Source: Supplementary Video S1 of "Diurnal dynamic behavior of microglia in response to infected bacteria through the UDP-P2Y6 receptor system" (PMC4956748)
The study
The authors use two-photon microscopy through a cranial window over the somatosensory cortex of living, anaesthetised adult mice to film microglia after substances or bacteria are injected locally, and compare times of day and drug or gene-silencing treatments.

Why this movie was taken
It belongs to the ATP injections, used because ATP is released when neurons are damaged. By its number and the text, this is the ATP injection at ZT2 (2 h after lights on, the sleeping phase); the frames carry no label. The mice are CX3CR1+/GFP, so microglia are green. 10 mM ATP is injected 50–100 µm deep through a glass capillary (tip 3–6 µm). The red streak entering from the left is probably the capillary; rhodamine-dextran is stated for the bacterial solutions, and its use with ATP is assumed. Each frame should be a projection of a z-stack (1 µm steps, 15 µm above to 15 µm below the tip), every 5 min for 40 min. No clock or scale bar is shown. Single panel.

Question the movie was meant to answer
What, if anything, do microglia and their processes do around the capillary tip over time after ATP injection at this time of day?

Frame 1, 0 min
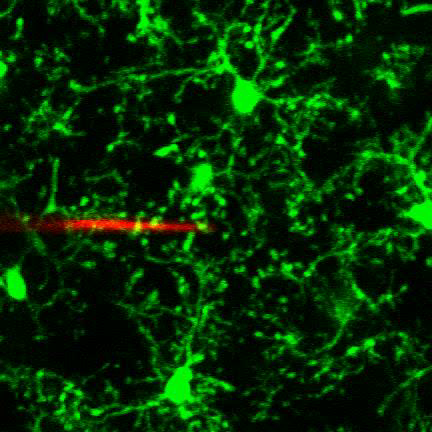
Microglia, the resident immune cells of the cortex, tile this tissue, each cell patrolling its own territory. GFP expressed from the CX3CR1 locus fills their cytoplasm, so cell bodies and processes both show, while the neurons, astrocytes and vessels between them stay dark. In other work, the fine processes constantly extend and retract while the cell bodies stay put, and ATP leaking from damaged cells is sensed largely by P2Y12, a G-protein-coupled receptor that steers processes up the gradient through actin remodelling. The injected ATP imitates that damage signal without requiring a large wound, and the experiment asks whether microglia answer it in the early sleeping phase.

At this point the microglia look ramified and surveying: several well-separated cell bodies send out long branches that divide into fine twigs in many directions, with no ring or dense cluster of processes around the capillary tip. One cell body lies close to the tip, with short, blunt processes between it and the capillary. These could be an early response to ATP or insertion, but a single frame cannot distinguish that from normal arbor. Processes overlapping the capillary may lie above or below it, because this is a projection. Directed growth should appear as twigs lengthening toward the tip from several cells.

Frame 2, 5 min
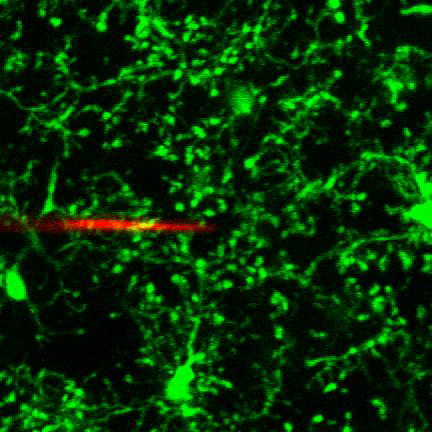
Many microglial processes now end in short, rounded swellings, several of them scattered just beyond and to either side of the capillary tip. In other work, processes drawn by ATP often carry bulbous endings, where actin-driven growth advances the tip, so this could be the start of a P2Y12-guided response. Similar swellings also lie well away from the capillary, though, and they form no closed ring or converging front, so directed growth is not yet established.

The cell body nearest the tip has almost vanished and the one beyond it has dimmed, while three other somata remain bright in place. Migration or death within 5 min is unlikely; more probably the tissue shifted in depth, perhaps from injection pressure, carrying those somata partly out of the imaged slab. The same shift would exchange some of the twigs in view and cut others into dots, so part of the apparent remodelling may not be real.

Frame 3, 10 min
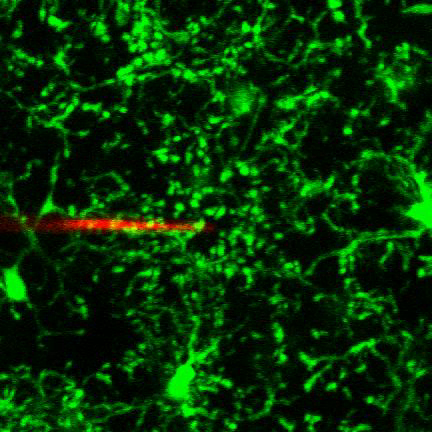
Microglia are now changing their processes while their cell bodies stay anchored: the three bright somata and their main branches hold position, so most of this interval's change is probably real remodelling rather than another large tissue shift. The dimmed somata have not recovered, which fits a shift that has since settled.

Around the capillary tip, rounded process endings have become somewhat more crowded, in a loose, broken arc beyond and beside it, and one ending now overlaps the capillary just behind its end. This fits processes advancing up an ATP gradient, probably through P2Y12 and local actin assembly, but individual endings cannot be matched reliably across 5 min, so their direction of travel is uncertain.

Farther out, on the side beyond the tip, several swellings have given way to thinner, branched twigs, while others cluster well away from the capillary. The swellings alone are therefore not a marker of attraction. A dark gap remains beside the tip, and no closed ring has formed.

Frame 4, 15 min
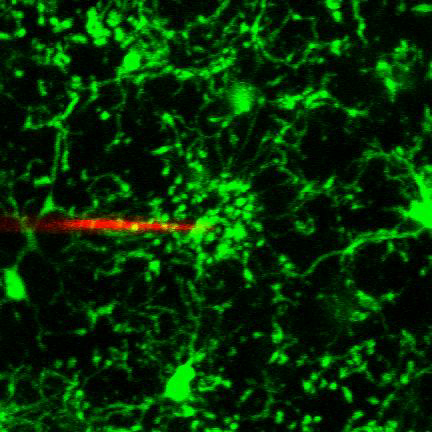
Microglia are now sending processes in toward the ATP source. The loose arc of endings seen at 10 min has drawn together into a dense cluster at and just beyond the capillary tip, filling much of the dark gap there and covering the end of the capillary. The tissue just outside has lost many of its swellings, and thin, fairly straight processes now run toward the cluster from the side beyond the tip. Crowding at the centre with thinning around it is what inward growth predicts, and makes directed attraction much more likely than random remodelling.

The three bright somata stay anchored, so this is extension of processes, probably steered by P2Y12 and driven by actin assembly at the bulbous ends. Approach from several sides suggests that more than one cell contributes. Another soma has come into view farther away and one beyond the tip has brightened, probably through a small depth shift, which alone would not centre a cluster on the tip. Swellings also persist far from it.

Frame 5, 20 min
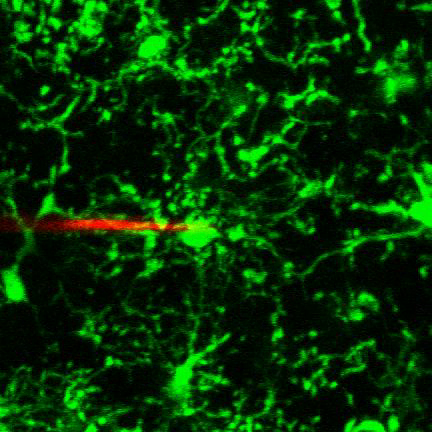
The microglial response at the ATP source has probably compacted: the crowd of separate endings seen at 15 min has given way to one dense mass at the capillary tip, with far fewer endings just beyond it. Faint, fine processes sweep toward the mass from the far side, as expected if P2Y12-guided processes have arrived and packed together, which in other work helps wall off a damaged site. The anchored cell beyond the tip also shows a longer, thicker branch pointing at it, possibly by extension.

A change in depth is a serious rival explanation. The soma beyond the tip has nearly faded, another body has appeared at the field's edge, and the lower anchored soma has dimmed, so the tissue is shifting again. The mass is about soma-sized and could be a cell body brought into the imaged slab. It is unlikely to be the one lost near the tip at 5 min, which lay across the capillary, about two and a half soma lengths away. Convergence remains likely, but its tightening is uncertain.

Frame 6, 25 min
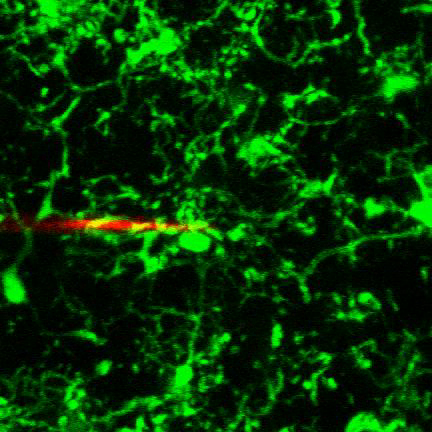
Microglia are still holding signal around the ATP source, and the response is now building behind the tip rather than ahead of it. The dense mass has resolved into a smooth oval beside the capillary tip, distinct from a mesh of fine, looped processes on the tip's other side. Its size, even brightness and sharp outline resemble a cell body, which would have come into view by a depth shift, since migration within 5-10 min is unlikely. Tightly packed process endings would look much the same in a projection, so its identity stays open.

Signal overlapping the capillary now extends farther back along its shaft, and a thick, branched process has become prominent beside the shaft just behind the tip. Microglia are perhaps spreading along the capillary toward residual ATP or the insertion track, although a projection cannot prove contact. Separate endings above the tip have given way to loops, consistent with actin-driven remodelling after arrival.

The large anchored cell beyond the tip does not keep advancing: its tip-directed branch has thinned and ends mainly in a swelling nearer the soma, while another branch has lengthened sideways. The response therefore looks local and persistent rather than steadily tightening.

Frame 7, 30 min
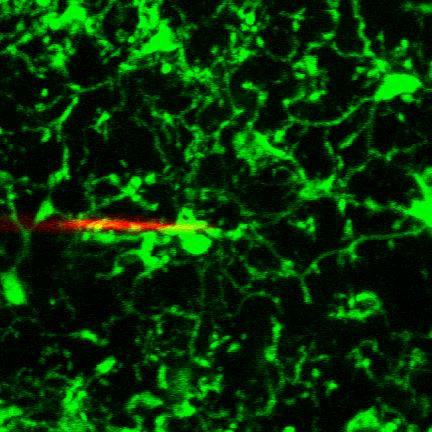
The microglial response at the ATP source has persisted and is still building along the capillary just behind the tip, with no new wave of endings arriving from beyond it. The soma-like oval beside the tip now looks continuous with signal crossing the capillary to a small, thick loop on the other side. The mesh of fine loops seen there at 25 min has thinned, perhaps as processes merged or withdrew. The branched process behind the tip has thickened, and a strand running beside the shaft has brightened. Overlap with the shaft itself has weakened near the tip, so the processes seem to flank the capillary more than cover it. This supports spreading along the shaft, although a depth shift could also bring such thick processes into view.

The large anchored cell beyond the tip has lost most of the swelling on its tip-directed branch, while its long sideways branch is almost unchanged. That suggests local actin turnover rather than sustained advance.

Farther out, one soma has brightened along with branches already faintly visible, while the lower anchored soma has almost vanished. Another depth shift explains this better than rapid growth or death. New rounded endings on the shaft's other side, well behind the tip, could be real remodelling or newly exposed arbor.

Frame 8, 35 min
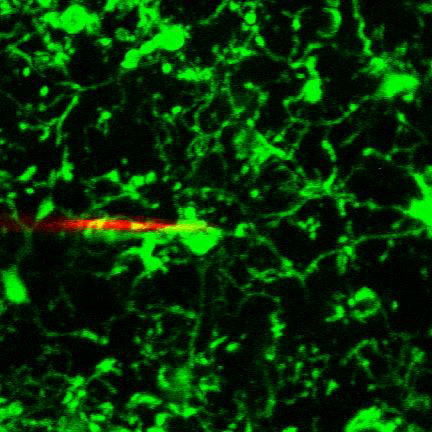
Microglia still hold the ATP source locally, and the contact there has changed shape more than it has grown. The soma-like oval beside the tip has broadened into a wedge along the capillary's end, and the small loop opposite has become a compact knob. The thick, branched process behind the tip and the strand beside the shaft persist, so the response there is being maintained. Just beyond the tip, the signal that bridged toward a neighbouring ending has retracted or left the imaged depth, so no closed ring of processes is forming.

One branch aimed at the tip from the far side has thickened along a path already faintly visible, probably as cytoplasm and actin filled an existing process. The large anchored cell has lost a side twig at the fork of its long branch, while the tip-facing arm persists: selective turnover, not a new advance.

Farther out, a rounded body on a stalk has appeared, and another cell now shows a thick process ending in a bulb; neither points clearly at the tip. A nearby soma has blurred and its branch thinned, so renewed depth shift could explain some of this.

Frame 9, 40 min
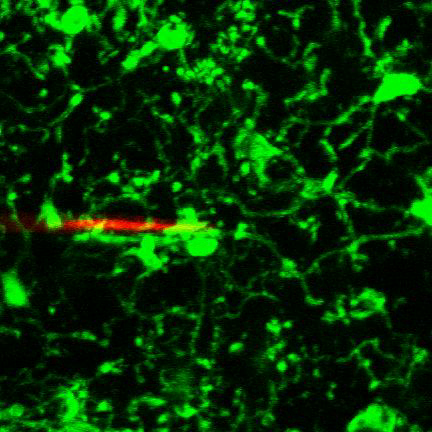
Microglia end the movie still holding processes around the ATP source, without enclosing it. The soma-like mass beside the tip is oval again, so the wedge I described at 35 min was probably transient overlap or local remodelling, while the knob opposite has broadened.

Processes remain engaged with the capillary behind its tip: the strand beside the shaft is now more continuous and reaches toward the thick, branched process nearer the tip, which persists. A swollen ending farther back has enlarged and now overlaps the shaft. The response has probably spread along the capillary, perhaps toward residual ATP or the insertion injury, though projection cannot prove contact.

Beyond the tip, a branch bends toward it more continuously, but the large anchored cell has extended a hooked twig away from it, so actin-driven growth is not uniformly directed. The stalked body has vanished and the blurred soma has sharpened, again suggesting depth shift. Overall, the movie supports probable attraction of processes from around the tip, clearest by 15 min, then a lasting local response at the tip and along the shaft behind it.

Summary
Microglia tile the cortex and survey it with motile processes. ATP from damaged cells is known from other work to draw these processes in through P2Y12 (PMC7840491) and actin remodelling. At 0 min the cells were ramified, with no process cluster around the tip. Rounded endings were scattered around it at 5 min and formed a loose arc by 10 min. By 15 min they formed a dense cluster over the tip while the tissue just outside thinned, the best evidence of attraction. In brain slices, processes also converge on an ADP-filled pipette in about 15 min (PMC6916289). At 20 min one compact mass lay at the tip, and it persisted to 40 min as a soma-like oval with a knob across the capillary. From 25 min a thick, branched process and a strand grew brighter beside the shaft behind the tip and stayed. No closed ring formed.

Two somata stayed essentially in place throughout, so extension fits better than migration, though others faded or appeared, suggesting depth shifts.

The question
After ATP injection, microglia probably send processes to the capillary tip within about 15 min and keep a local response there, and along the shaft behind it, to 40 min, while the trackable somata stay put. The movie answers this partly. The accumulation is visible by comparing 0 and 10 min with 15 and 20 min, and its persistence shows at 30 and 40 min. Individual processes cannot be followed across 5 min steps, the mass at the tip is not identified, and changes in depth add or remove structures. Another movie from the same paper, with a capillary in place but its treatment unlabelled, shows no comparable cluster, so a capillary alone need not produce one. That is not a known vehicle injection, so ATP still cannot be separated from insertion injury. This movie alone also says nothing about whether the sleeping phase changes the response.

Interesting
1. The oval at the tip (20–40 min) could be packed process endings or a soma from another depth; I am undecided. It has the size and even brightness of a soma, and other bodies came into view at the same time. The soma lost near the tip at 5 min lay about two and a half soma lengths away, so it is an unlikely source. In another movie of the same paper, a crowd of endings closes around the tip and then collapses into a compact mass with straight processes trailing behind, much like the 15 to 20 min change here. A nuclear label, sparse multicolour microglia and the unprojected stacks would separate these.

2. Far from the tip, beyond it, processes form a loop about the size of a cell body at 30 min, more broken at 40 min. It could be wrapping of a neuron or vessel, or phagocytosis. Confidence is low, because a hazy soma lay nearby at 0 min and the loop may be its arbor. Neuronal and vascular labels with finer stacks would test it.

3. Bulbous endings appear far from the tip as well as near it, and clusters remain there at 40 min. They may reflect ordinary surveillance, widely spreading ATP, or processes cut by the imaged slab. Their presence is clear, their cause uncertain. Vehicle injection, P2Y12 blockade, an extracellular ATP sensor and faster imaging would distinguish these.

